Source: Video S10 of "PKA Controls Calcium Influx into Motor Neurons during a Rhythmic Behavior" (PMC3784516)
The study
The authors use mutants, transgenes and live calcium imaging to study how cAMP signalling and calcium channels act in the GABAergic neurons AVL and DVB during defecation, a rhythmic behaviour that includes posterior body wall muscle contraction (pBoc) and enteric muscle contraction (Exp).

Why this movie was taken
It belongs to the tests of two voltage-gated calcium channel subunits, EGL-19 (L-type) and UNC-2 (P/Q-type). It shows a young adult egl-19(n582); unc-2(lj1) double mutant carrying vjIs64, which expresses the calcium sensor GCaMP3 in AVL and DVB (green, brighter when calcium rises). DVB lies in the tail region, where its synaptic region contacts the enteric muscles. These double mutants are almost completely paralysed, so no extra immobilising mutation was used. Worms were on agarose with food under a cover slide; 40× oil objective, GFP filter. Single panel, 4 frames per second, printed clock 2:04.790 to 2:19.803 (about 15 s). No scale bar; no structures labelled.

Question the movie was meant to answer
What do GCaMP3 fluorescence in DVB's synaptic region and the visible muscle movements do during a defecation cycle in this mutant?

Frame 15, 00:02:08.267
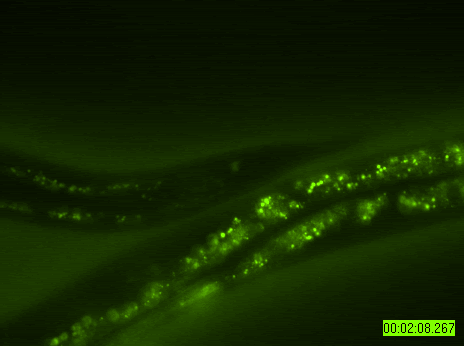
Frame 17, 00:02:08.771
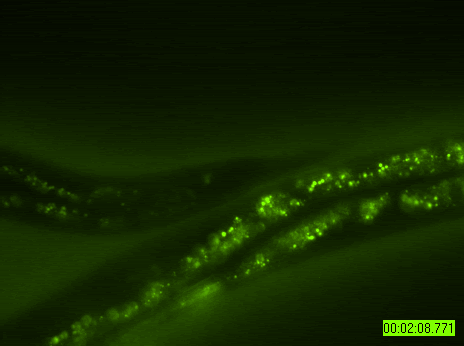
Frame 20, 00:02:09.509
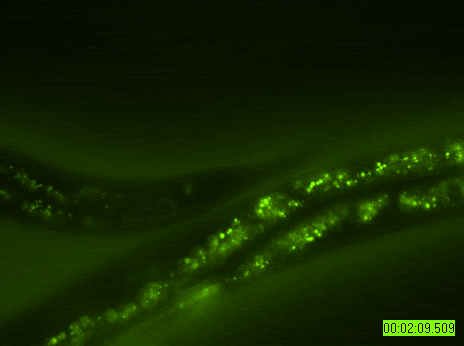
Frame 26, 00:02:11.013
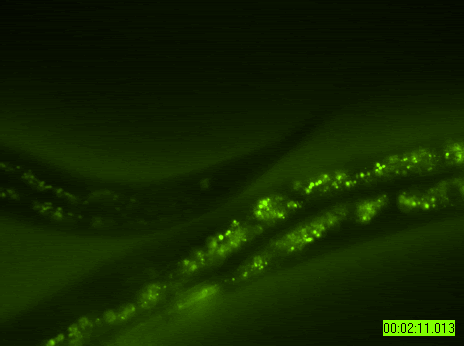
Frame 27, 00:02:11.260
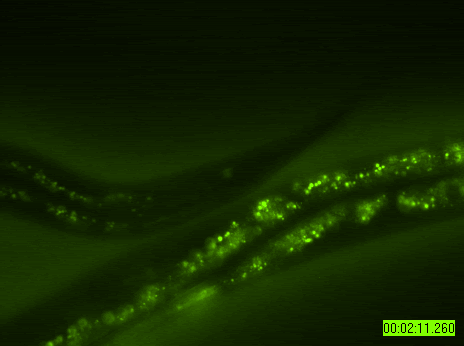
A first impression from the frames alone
Probable pBoc proceeds without a strong DVB signal or visible Exp. Seen: the gut-to-DVB stretch shortens by about a third over 2 s and then re-extends, while the DVB spot stays dim and no abrupt hindgut jerk appears at the expected time about 5 to 6 s after onset. Established: pBoc is driven by gut protons acting on muscle, whereas Exp needs AVL and DVB. Inference: the cycle is intact up to the muscle step and fails at or after neuronal excitation, as expected if EGL-19 and UNC-2 supply calcium entry. This bears directly on the question, but it is one cycle and enteric muscle weakness from reduced EGL-19 could also hide Exp.

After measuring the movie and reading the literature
Gut cycle contracts without expulsion; faint nerve flicker
In one filmed defecation cycle of a calcium-channel double mutant, the tail-end body contraction happens and no expulsion is seen, as the authors already report; a thin process in the position of the nerve may brighten faintly at the expected time, but that is unproven.

Tests that could not be run come first. There is one movie of a 'no-spike' egl-19;unc-2 cycle, so nothing here shows how often its details recur. Cell-specific rescue, muscle calcium and DVB stimulation, needed to place the fault in neuron or muscle, are not available. A box ROI like the paper's shows no calcium spike.

What is seen, in 1 of 1 cycle: the stretch between the last gut granules and the probable DVB cell body shortens by 31% from frame 13, stays short to frame 25 and re-extends, while the adjacent worm stays nearly still. The caption calls this pBoc, and a headward tail pull appears in all 5 other movies opened. No wild-type-sized expulsion jerk follows: after frame 30 the soma moves at most 3 px between frames, against 22-23 px in wild type at Exp. A much weaker Exp cannot be excluded. The soma never brightens. The reader's observation is correct. The other movie of this genotype (S9) also lacks Exp but has a visible weak synaptic signal.

It is not new. The caption says this, the text cites the movie for cycles without calcium influx, and Fig 7B-C counts them in 19 cycles. The inference that the cycle fails at or after neuronal excitation is the authors' own; they add a likely role for one or both channels in enteric muscle. The cause is not tested by this movie. A later study found no complete AVL action potentials and no expulsion in the same double mutant.

One tentative addition. The soma is not where the paper measures; the relevant structure is a ventral process (Fig 4A). In S10 a faint line lies there. Its intensity above local flanks goes from 24.1+-3.1 before contraction to 40.5+-2.4 at frames 35-41 and 25.5+-2.7 at frames 47-53; neighbouring granules stay level. The timing, 5-8 s after onset, is close to that of wild type and S9. The aex-2 no-spike movie gives -0.09 to +0.25 after pBoc, the wild-type spike up to +3.9. Against it: the box ROI shows no spike; in wild type the same measure drops by 0.3-0.8 during re-extension before the spike, so movement can shift it; single late S10 frames reach +0.24 to +0.49; S9 could not be calibrated. I put a real DVB transient at about 40-45%, with focus or rotation nearly as likely. The raw recordings, with the process traced in every 'no spike' cycle, would settle it.

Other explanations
1. No transient; the thin process changes focus or rotates during late re-extension. For: tail still extending at frames 33-42, line slope changes from about -0.56 to -0.44, and S1 shows movement-linked shifts of the same measure. Against: slopes at frames 39-43 (-0.40 to -0.48) are like those before contraction but the line is brighter; granules and S2 level. About 40%.
2. Glare from the neighbour's gut. For: gave a false hump in a wide ROI. Against: flank level flat, frames 47-53 at the same position are back to baseline. About 7%.
3. Calcium in another GCaMP3-expressing process such as the AVL axon. Not tested. About 8%.
For the main observation: locomotion rather than pBoc, about 5%; weak enteric muscle hiding Exp while the neuron also signals weakly: not excluded, not testable without muscle calcium or DVB stimulation.

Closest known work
PMC3784516 (opened; source): same animal, same result; it calls the cycle spikeless. PMC9120479 (opened): in egl-19;unc-2 complete AVL action potentials were never evoked and expulsion was eliminated in freely moving worms; same genes and behaviour, but AVL electrophysiology rather than DVB synaptic calcium. It cites DVB/AVL transients as largely all-or-none, which speaks somewhat against a small graded transient. PMC9374441 and PMC4657007: seen in search only, not opened. Left as new: only the unproven faint line brightening in one cycle.

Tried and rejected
Fixed percentile ROIs: a hump at frames 40-45 in S10 rejected because the neighbour's gut entered the box; the same measure missed the visible S9 signal, so its negatives do not count. Two soma trackers lost the cell after frame 26; replaced by template matching, correlation >=0.89. Line fit with +-5 px search hit its bound at frames 29-35; redone wider. S9 dF/F0 is meaningless (negative baseline). A bright streak in the neighbour rises slowly (95th percentile 77 to 89, then 80); not pursued.

